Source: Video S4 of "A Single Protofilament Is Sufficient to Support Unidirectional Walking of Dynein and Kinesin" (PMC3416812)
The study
The authors test how many protofilaments a motor protein needs as its track. They compare ordinary microtubules with zinc-induced tubulin sheets (zinc-sheets), in which neighbouring protofilaments are antiparallel and face opposite sides, so that motor binding sites are expected to be exposed only along one edge. It is an in vitro study with purified proteins; there are no cells.

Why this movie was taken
It is one of a set of gliding assays with microtubules or zinc-sheets, untreated or fixed with glutaraldehyde (GA), on glass coated with dynein or kinesin. Here GA-fixed zinc-sheets, stabilised with paclitaxel, are on glass coated with cytoplasmic dynein from porcine brain, in buffer with 1 mM ATP. GA was used to prevent depolymerisation. Dark-field microscopy, single greyscale panel: tubulin polymers appear bright by scattered light; the dynein is not labelled. Yellow scale bar 2 µm. Playback is 40 times real speed; the frame interval is not stated and no clock is printed.

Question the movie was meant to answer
Do GA-fixed zinc-sheets move on a dynein-coated surface, and if so, how?

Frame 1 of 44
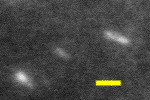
Three tubulin polymers lie on or very near a dynein-coated surface, apparently awaiting a test of whether a single edge can serve as a track. In a gliding assay, the dynein is held on the glass and its motor heads are free to bind tubulin. Each head couples ATP hydrolysis to cycles of binding, power stroke and release, stepping toward a protofilament's minus end. Because the motor is anchored, the polymer slides instead, plus end leading. An ordinary microtubule offers many parallel protofilaments, all of one polarity. A zinc-sheet alternates polarity and facing, so dynein probably finds usable sites along just one edge. Directed gliding would suggest that very few protofilaments, perhaps one, are enough; jitter or stalling would suggest weak engagement or opposing pulls. Glutaraldehyde cross-links keep the sheets from depolymerising, but could also mask binding sites.

The polymers are short and unequal: the longest is about 1.8 to 2 µm, the brightest roughly 1.3 µm and the faint middle one just under 1 µm. Their slants are only loosely alike. They scatter unequally, and the longest is slightly brighter toward its ends, probably reflecting differences in tubulin mass, width or tilt. Dynein is invisible, and one frame cannot show whether any polymer is bound, moving, or which way its edge points.

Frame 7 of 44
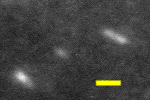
The sheets stay attached to the surface and none glides steadily. Through frame 6 all three only jitter by a few hundredths of a micrometre to 0.1 µm. In the last step the longest one slips about 0.15 µm, mostly along its own axis and toward the end nearer the faint sheet, and tilts by about 3 degrees. That is larger than its jitter so far, but one step cannot show whether it is a motor's pull or a loosened hold.

Unattached polymers this small would be expected to diffuse away or tumble, so something is holding them. That could be dynein heads bound without productive stepping, opposing pulls from antiparallel protofilaments, or plain sticking to the glass. The frame interval is unknown, but in companion movies of this study at the same playback factor, fixed microtubules and an unfixed zinc-sheet on dynein advance roughly 0.5 to 0.8 µm per frame. If the frame interval is similar, six steps would have carried a freely gliding polymer several micrometres. Those movies also contain bright polymers that never move, so simple sticking is common in this assay. The polymers keep their lengths, as expected for fixed sheets; they brighten and dim together, so this is not gain or loss of tubulin.

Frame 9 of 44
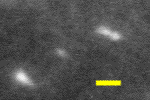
The longest sheet now moves along its own axis, carrying on from the small slip seen at frame 7. It shifts about 0.6 µm in two steps, roughly 0.4 µm and then 0.2 µm, with the end nearer the faint sheet leading. The second step is slightly more sideways. Its slant returns to about what it was in the first frames, so it has translated without a lasting turn. The other two sheets stay put, so this is not stage drift.

Surface-bound dynein may have started stepping along the sheet's exposed edge, pulling it lengthwise; if so, the leading end would be the plus end of the protofilament in use. The larger step is close to the per-frame advance of microtubules gliding on dynein in a companion movie, if the frame intervals match. Three steps the same way cannot exclude an alternative: a tether let go, and the sheet diffused along its axis while weakly bound. Isolated human dynein shows such diffusive or static behaviour on microtubules (PMC5473941). Continued travel the same way would favour stepping; a return would favour diffusion. The stationary sheets may be stuck to the glass or lack an accessible edge.

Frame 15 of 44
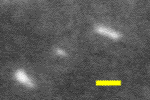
The sheet that moved slows and then stops. The longest sheet creeps about another 0.15 µm the same way, most of it by frame 11, and then holds its place and slant through frame 15 without sliding back. The other two hold their places as well. The first move therefore totals about 0.9 µm from where the sheet started and ends by deceleration, not by an abrupt halt.

The pause fits neither simple prediction. Continuous dynein stepping should have carried the sheet onward, while free diffusion along its axis should have kept it wandering. Something has caught it again. With 1 mM ATP, active dynein heads should detach quickly, so a hold this long probably involves inactive heads, contact with the glass, or motors pulling against each other. A slowing approach could mean that an added contact began to drag on the sheet before it stopped. The move could still have been a brief burst of stepping, or a slip after one tether failed; another move in the same direction would favour stepping.

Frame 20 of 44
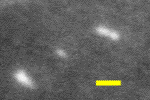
The sheets remain held, and none of them glides during these five frames. The longest sheet, the one that moved earlier, stays within about 0.1 µm of its resting place with almost the same slant, and the other two only jitter by a similar amount, about as much as they do from one frame to the next. Its pause has now lasted roughly nine frames, longer than the move itself, which makes a brief rest between dynein steps less likely and a firm hold more likely.

What holds it is still open. Opposing pulls are less expected if each sheet exposes usable sites along only one edge, unless several sheets are stacked with edges of opposite polarity. Inactive dynein heads or direct sticking to the glass therefore seem the simpler guesses. The stillness does not show that dynein cannot use the edge, since a few such anchors could stall working motors.

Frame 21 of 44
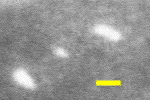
The sheets stay held, and no dynein-driven movement appears in this single step. All three keep their positions and slants to within the usual jitter of about 0.1 µm, including the longest sheet, which remains where its earlier jump left it. They look brighter and broader, but the background has brightened with them, so this is an illumination or exposure change and not tubulin adding to the sheets. The two bright spots along the longest sheet now merge into one for the same reason, so they say little about how its tubulin mass is distributed.

One more still frame adds only slightly to the case for a firm hold. It cannot separate inactive dynein heads from sticking to the glass, nor show whether working motors are pulling against those anchors.

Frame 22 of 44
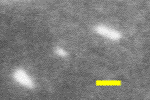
The sheets are still held, with no dynein-driven gliding over this single step. All three keep their places and slants to within the usual jitter of about 0.1 µm, and the longest sheet stays where its earlier jump left it. The sheets and the background have dimmed together, and the sheets look narrower again. This supports the earlier reading that the brightening at frame 21 came from illumination or exposure and that no tubulin was gained or lost, as expected for cross-linked polymers.

The pause of the longest sheet is now one frame longer, which fits a firm anchor such as an inactive dynein head or contact with the glass. It remains unknown whether active motors are also engaged along an edge, because stepping against such an anchor would produce no visible travel.

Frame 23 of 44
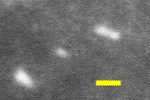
The sheets stay held, and dynein produces no visible gliding over this step. All three keep their places and slants to within the usual jitter of about 0.1 µm, and the longest one remains where its earlier jump left it.

As the whole field dims further, the longest sheet again resolves into two brighter stretches with a weaker join. This supports the earlier view that their merging at frame 21 came from brightness and not from a change in the polymer. The pattern probably reflects uneven tubulin mass along the sheet, such as layering or two short sheets joined end to end, though uneven height above the glass could look similar. If two pieces are joined, their usable edges could point opposite ways and dynein could pull against itself, but this frame gives no direct sign of that. An inactive head or sticking to the glass explains the pause equally well.

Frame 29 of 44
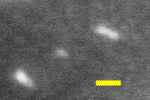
The sheets remain held on the dynein surface, and none glides clearly over these six frames. All three keep their places and slants to within the usual jitter of about 0.1 µm. The longest sheet has now stayed put for roughly eighteen frames since its first move ended; its last two positions lie at the forward edge of its jitter, too little to call a second move. A weak, shifting hold by a few cycling dynein heads should probably have let it slide or swivel again by now, so a longer-lasting anchor, such as an inactive head or contact with the glass, looks more likely. The first move remains an isolated event that could be a burst of stepping or a slip.

The weak join along this sheet looks variable from frame to frame, but averaged over this stretch it persists at the same strength as in earlier stretches, before and after the sheet moved. It therefore travels with the polymer and is probably a real unevenness in tubulin mass or height, such as layering or two short pieces end to end. It still gives no direct sign that oppositely directed edges pull against each other.

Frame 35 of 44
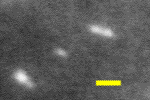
The longest sheet is moving again, sliding about 0.45 µm mostly lengthwise, in the same direction as its first move and with the same end leading. It creeps forward by a few hundredths of a micrometre per frame up to about frame 32, then takes its largest step, 0.2 to 0.25 µm, between frames 33 and 34 before slowing. As it advances it turns by about 5 degrees: the leading end swings sideways while the trailing end stays on its line. The other two sheets stay put, so this is local to that sheet, and its hold was releasable and not permanent.

A second move the same way after a long pause, without a visible reversal, fits dynein stepping along one exposed edge better than a single slip does. A few motors could probably pull it once an inactive head or surface contact lets go, giving stop-and-go travel. Turning while advancing would fit a pull applied along one edge, off the sheet's midline; an unfixed sheet in a companion movie glides on dynein along a circle about 7 µm in radius. One-dimensional diffusion while loosely tethered can still give two short runs the same way by chance.

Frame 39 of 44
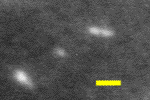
The longest sheet pauses, then advances and turns once more in a single short move. It keeps its place and slant from frame 35 to frame 36. It then moves forward about 0.15 µm, the same end leading, while turning by roughly 6 to 7 degrees, nearly all of it between frames 36 and 37, and holds the new slant through frame 39. The leading end swings sideways by a little under 0.2 µm while the trailing end stays close to its line. The turn is in the same sense as the one that accompanied the slide before it. The other two sheets show no comparable move.

This is therefore not a free pivot about the middle. The sheet is probably steered by attachments lying toward its rear, either dynein heads or a surface contact, with the front free to swing. A motor pulling along one edge could both advance and turn it, as on the curved paths that zinc-sheets follow in companion movies. Thermal swinging of a loosely held front end during a short slip would look much the same.

The slide seen by frame 35 has not become steady gliding. Short forward moves and pauses fit intermittent dynein engagement along an edge, but loosely tethered diffusion is not excluded.

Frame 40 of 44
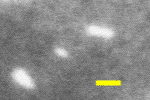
The sheets are held again, and dynein drives no visible gliding over this single step. The longest sheet keeps its place to within the usual jitter of about 0.1 µm and stays within a few degrees of the slant it reached by its recent swivel; the other two also stay put. All three look brighter and broader, but the background has brightened with them, so this is illumination or exposure and not added tubulin.

A sheet turning freely about one attachment should keep swinging, so its steadiness since the swivel hints that a second contact has formed, perhaps another dynein head or a touch on the glass. That is a guess from only a few frames, and a slow or stiff pivot could look the same. The pause does not separate intermittent stepping along the edge from loosely tethered diffusion.

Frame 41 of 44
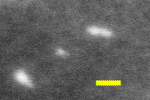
The sheets stay held on the dynein surface, and none glides over this single step. All three keep their places to within the usual jitter of about 0.1 µm, and the longest sheet keeps the slant it reached by its swivel. The sheets and the background have dimmed together and the sheets look narrower again, so the broadening at frame 40 came from illumination or exposure, and the cross-linked polymers neither gained nor lost visible tubulin.

The longest sheet's steadiness now lasts one frame longer, which adds slightly to the guess that more than one contact restrains its turning. Those contacts could be dynein heads bound without productive stepping or touches on the glass. Its earlier pause also ended in a slide, so this hold may be temporary too, and it still does not separate intermittent stepping along the edge from tethered diffusion.

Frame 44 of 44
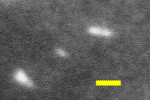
The movie ends with all three sheets still held on the dynein surface, with no gliding over these last three frames. Each keeps its place to within the usual jitter of about 0.1 µm, and the longest sheet stays within a degree or so of its latest slant. That steadiness adds a little to the guess that more than one contact restrains it.

Across the movie, two sheets never travelled. The longest made a few short forward moves separated by pauses, always with the same end leading, for a net travel of about 1.5 µm, less than its own length; the later moves also turned it by about 12 degrees in one sense. Fixed zinc-sheets can therefore stay attached and sometimes advance, but none here shows sustained gliding. In companion movies fixed microtubules and an unfixed sheet glide on dynein for many frames, so the halting progress is not a general failure of the motor. Dynein may engage an edge only intermittently, because usable sites are few, cross-linking masks some of them, or inactive heads and glass contacts act as brakes. Tethered diffusion remains possible; a surface without ATP and many more fixed sheets would help separate these explanations.

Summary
In this assay, glass-held dynein binds tubulin and uses ATP to step toward a protofilament's minus end, so a free polymer should slide plus end first. In a zinc-sheet, usable sites are expected along only one edge. The three fixed sheets stayed attached throughout, with no visible tubulin loss.

The longest sheet jittered in place through frame 6, then advanced lengthwise by about 0.9 µm, mostly between frames 6 and 9, and slowed to a stop by about frame 11. It held until about frame 27, crept forward, and slid again by frame 35, for about 0.5 µm, turning by about 5 degrees. Between frames 36 and 38 it advanced a further 0.15 µm or so while turning another 6 degrees in the same sense, then held through frame 44. The other two only jittered.

All the moves went the same way, with the same end leading, for a net travel of about 1.5 µm. The mover therefore made stop-and-go, same-direction progress, which favours intermittent dynein stepping over tethered diffusion. Real times are unavailable because the frame interval is not stated. In companion movies at the same playback factor, fixed microtubules and an unfixed zinc-sheet on dynein advance roughly 0.5 to 0.8 µm per frame. The largest single step here, about 0.4 µm, approaches that if the frame intervals match, but the average over the movie is far slower.

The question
The movie answers it partly. At least one fixed sheet moves: the longest advances between frames 6 and 11, again between about frames 28 and 35, and briefly at frames 36 to 37, while its neighbours stay put, which rules out stage drift. The motion is mainly lengthwise, intermittent and in one direction, with long pauses and, in the later moves, a turn of about 12 degrees in total. Frames 1, 15, 23, 35 and 39 show the progress without reversal.

This fits dynein walking along one exposed edge. However, a few same-direction moves by one sheet could still arise by chance from diffusion, since isolated human dynein can be diffusive or static on microtubules (PMC5473941), and two sheets never travelled. The movie shows neither sheet polarity nor the number of protofilaments used, and contains no ATP-free control.

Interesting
1. The same end leads before and after a pause of more than fifteen frames. The sheet may keep using one edge, or edges of one polarity. On kinesin, single protofilaments split from microtubules also glide, but more slowly than intact microtubules and with pauses (PMC5522458), so halting travel is what few protofilaments might give. Confidence is high for the direction and low for the mechanism. Polarity-marked sheets, tracked in large numbers with and without ATP, would test it.

2. Neighbouring sheets behave differently: one moves and two stay held. The stationary ones may have inaccessible edges, opposing stacked edges, inactive dynein heads or glass contacts. Bright polymers that never move also appear among gliding ones in the companion movies of fixed microtubules on dynein and fixed sheets on kinesin, so simple sticking is a strong candidate. The difference is clear, but its cause is unknown. Varying dynein density, surface blocking and fixation, and checking stacking by electron microscopy, would separate these.

3. The longest sheet turns while it advances, in the same sense both times, with its leading end swinging sideways and its trailing end staying near its line. An off-centre pull along one edge could steer it this way, as on the circle an unfixed sheet follows on dynein in a companion movie; a front end swinging thermally about rear attachments could look similar. Confidence is high for the turn, moderate for its coupling to advance and low for the cause. Measuring path curvature against distance for many fixed sheets, with labelled dynein and different nucleotide conditions, would test this.

